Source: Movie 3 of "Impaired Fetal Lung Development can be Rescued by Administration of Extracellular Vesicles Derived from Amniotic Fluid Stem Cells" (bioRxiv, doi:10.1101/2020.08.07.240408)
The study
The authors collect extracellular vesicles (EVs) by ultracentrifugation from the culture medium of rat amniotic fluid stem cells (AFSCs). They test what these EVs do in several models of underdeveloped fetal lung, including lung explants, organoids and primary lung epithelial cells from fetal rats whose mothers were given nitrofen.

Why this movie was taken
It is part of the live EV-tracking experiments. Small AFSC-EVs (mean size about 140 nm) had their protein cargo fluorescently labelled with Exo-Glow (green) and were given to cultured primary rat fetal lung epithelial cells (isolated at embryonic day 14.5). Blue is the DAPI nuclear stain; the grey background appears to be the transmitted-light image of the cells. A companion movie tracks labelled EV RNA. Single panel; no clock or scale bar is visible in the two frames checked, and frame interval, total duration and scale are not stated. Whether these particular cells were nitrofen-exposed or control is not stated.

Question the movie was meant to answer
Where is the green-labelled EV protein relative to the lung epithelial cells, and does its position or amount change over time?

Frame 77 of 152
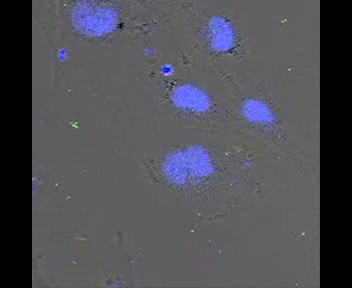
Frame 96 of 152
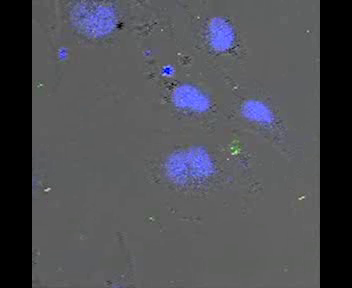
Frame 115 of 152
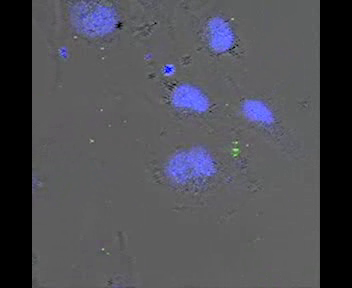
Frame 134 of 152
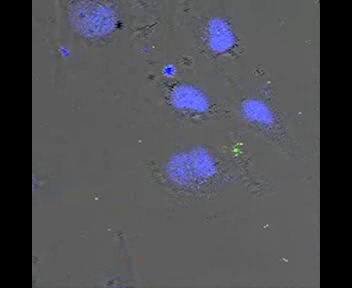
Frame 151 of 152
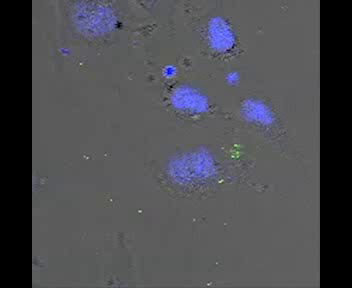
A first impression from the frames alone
One local EV-protein cluster grows in place, spreads into several puncta, then gains again without moving toward the nucleus. Frames: a faint patch at 77 becomes distinctly Exo-Glow-positive at 78, is stronger by 91-96, forms a narrow row of puncta around 112-125, and fans out from 129, while other labelled particles mostly come and go. Established: endocytosed EV cargo can collect in endosomes, and many endosomes later move toward the nucleus. Inference: the site may be an endocytic or surface-capture hot spot, or a clump that stuck and recruits others. Growth by subdivision into puncta with no net inward movement is not what simple settling of one rigid aggregate predicts.

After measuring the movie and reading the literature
A clump of labelled vesicles appears and stays
Halfway through the movie one patch of green-labelled vesicle material appears beside a lung cell nucleus, brightens in two quick steps and then stays put while its pieces shift, which fits a floating clump settling and sticking, although its arrival was not seen directly.

What cannot be settled comes first. There is one cluster in one protein-label movie, no membrane or endosome marker, one optical plane, and no Exo-Glow dye-only control that I found. The material may lie on, in or above the cell. Its arrival was not seen.

What is seen: extracellular vesicles (EVs) must land on a cell before they can be taken up. Here one site, and only one, keeps green label. It is empty for the first half. A grey patch at frames 75-77 turns green at 78, reaches about 2,000 units by 81, pauses, and steps to about 3,000-3,400 by 91-97. It then mostly fluctuates between 2,500 and 4,000. A late climb to about 5,000 falls back to 3,620; on refreshed frames alone green is 2,952, 3,364 and 3,620 while luma shows no net gain. The second gain is not secure.

The first reader's 'spreading' is mainly not splitting. The upper punctum appears separately near frame 90, about 10 pixels away, and drifts toward the rest. The puncta count goes up, down and up. Staying in place is confirmed: the gap to the nucleus edge is 25 pixels at first and 24 at the end.

Sister movies show label at fixed places in 3 of 3, but all use RNA label. Among sites not present early, 11 of 16 rise stepwise, and 5, mostly in the MSC-EV movie, grow gradually. At two sites in Movie 5 a preformed clump visibly drifts in and stops; one opens into a ring. In the main movie a blue particle without green label also drifts in and parks. If the site attracted visible particles, they should be denser around it; they are not (41 spots near, densities slightly below elsewhere).

The best-supported, still inferred, account is a clump that settles and sticks, with at least one later addition (about 60%). Capture of EVs one by one by the cell remains at about 22%, and a structure entering focus at about 13%.

The paper shows a similar green patch as a still in Fig. 3A and says cargo entered the cells; what I read does not describe how a patch forms. Free-dye panels in Fig. 5K-L concern PKH26 in other cells. The nearest paper opened, PMC13050282, filmed EVs gathering at the cell membrane and being endocytosed over minutes. What is left is one modest example in primary fetal lung cells. It is a caution that bright signal can arrive as clumps rather than single 140-nm vesicles (inference).

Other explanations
(1) Cell-surface capture or endocytic hot spot recruiting EVs one by one: about 22%. For: site beside granular cytoplasm; gradual growth at 5 of 16 sister sites; PMC13050282 describes outer-membrane accumulation with endocytosis over 8-10 min. Against: two-step growth, site empty for half the movie, no enrichment of visible passing spots (41 near). No marker to test it. It may also follow sticking of a clump.
(2) Labelled structure already present moving into the focal plane: about 13%. For: single plane, grey patch before green. Against: nuclear texture stable; the upper piece moves on its own.
(3) Display or codec artefact as the whole cluster: about 2%; it survives refresh frames 91, 121, 151. Codec does make the exact late gain, puncta count and grey-to-green change unreliable.
(4) True subdivision of one structure as the main process: about 3%; contradicted for the upper punctum, not excluded for the small late spot.
EV clump versus dye/protein aggregate cannot be told apart; both sit inside the 60%.

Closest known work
Nearest: PMC13050282 (opened, passages; 2026): live confocal of labelled EVs gathering at the outer membrane of HeLa and MDA-MB-231 cells with gradual endocytosis over 8-10 min and rising signal in vesicles below the membrane; warns that exogenous dye aggregates mimic EVs. Same: local build-up at a cell within minutes. Differs: endogenous luminal dye, cell lines, 4 C start. Left as new: one example with AFSC-EV protein label on primary fetal rat lung cells, in which a later piece joins and converges. No new mechanism.
PMC9982592 (opened, passages): quantum-dot EVs in endothelium go slow, fast inward, then confined perinuclear; differs, our cluster does not travel inward.
PMC11903687 (opened, passages): single small EVs bind and enter by membrane invaginations; single particles, no micrometre clump.
PMC8602309 (opened, passages): added GAPDH makes purified EVs, MSC EVs included, clump into chains; no live docking.
PMC6296015 (opened, passages): perinuclear EVs in endothelium after uptake; no formation time course in what I read.
Abstract only: PMC13054211, PMC12949999. A recalled paper on filopodia and endocytic hot spots was searched for, not found, and is not used.

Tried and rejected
Codec as origin of the cluster: rejected, persists on refresh frames. Stage drift: rejected. Global gain rise: rejected. Subdivision: contradicted for the upper punctum. Secure late gain: not supported. Local enrichment of passing particles: tested, none found. Stepwise onset as a general rule: not upheld, 11 of 16 sister sites, 3 of 7 in Movie 6. My first draft leaned on Movie 6 as a landing; narrowed, since appearance in one frame may be focus or codec. Count of total green elsewhere gave an unusable negative value, dropped. A script failed with an index error and was rerun. The site finder does find visible fixed sites. Micrometres not given: no scale bar in the movie.

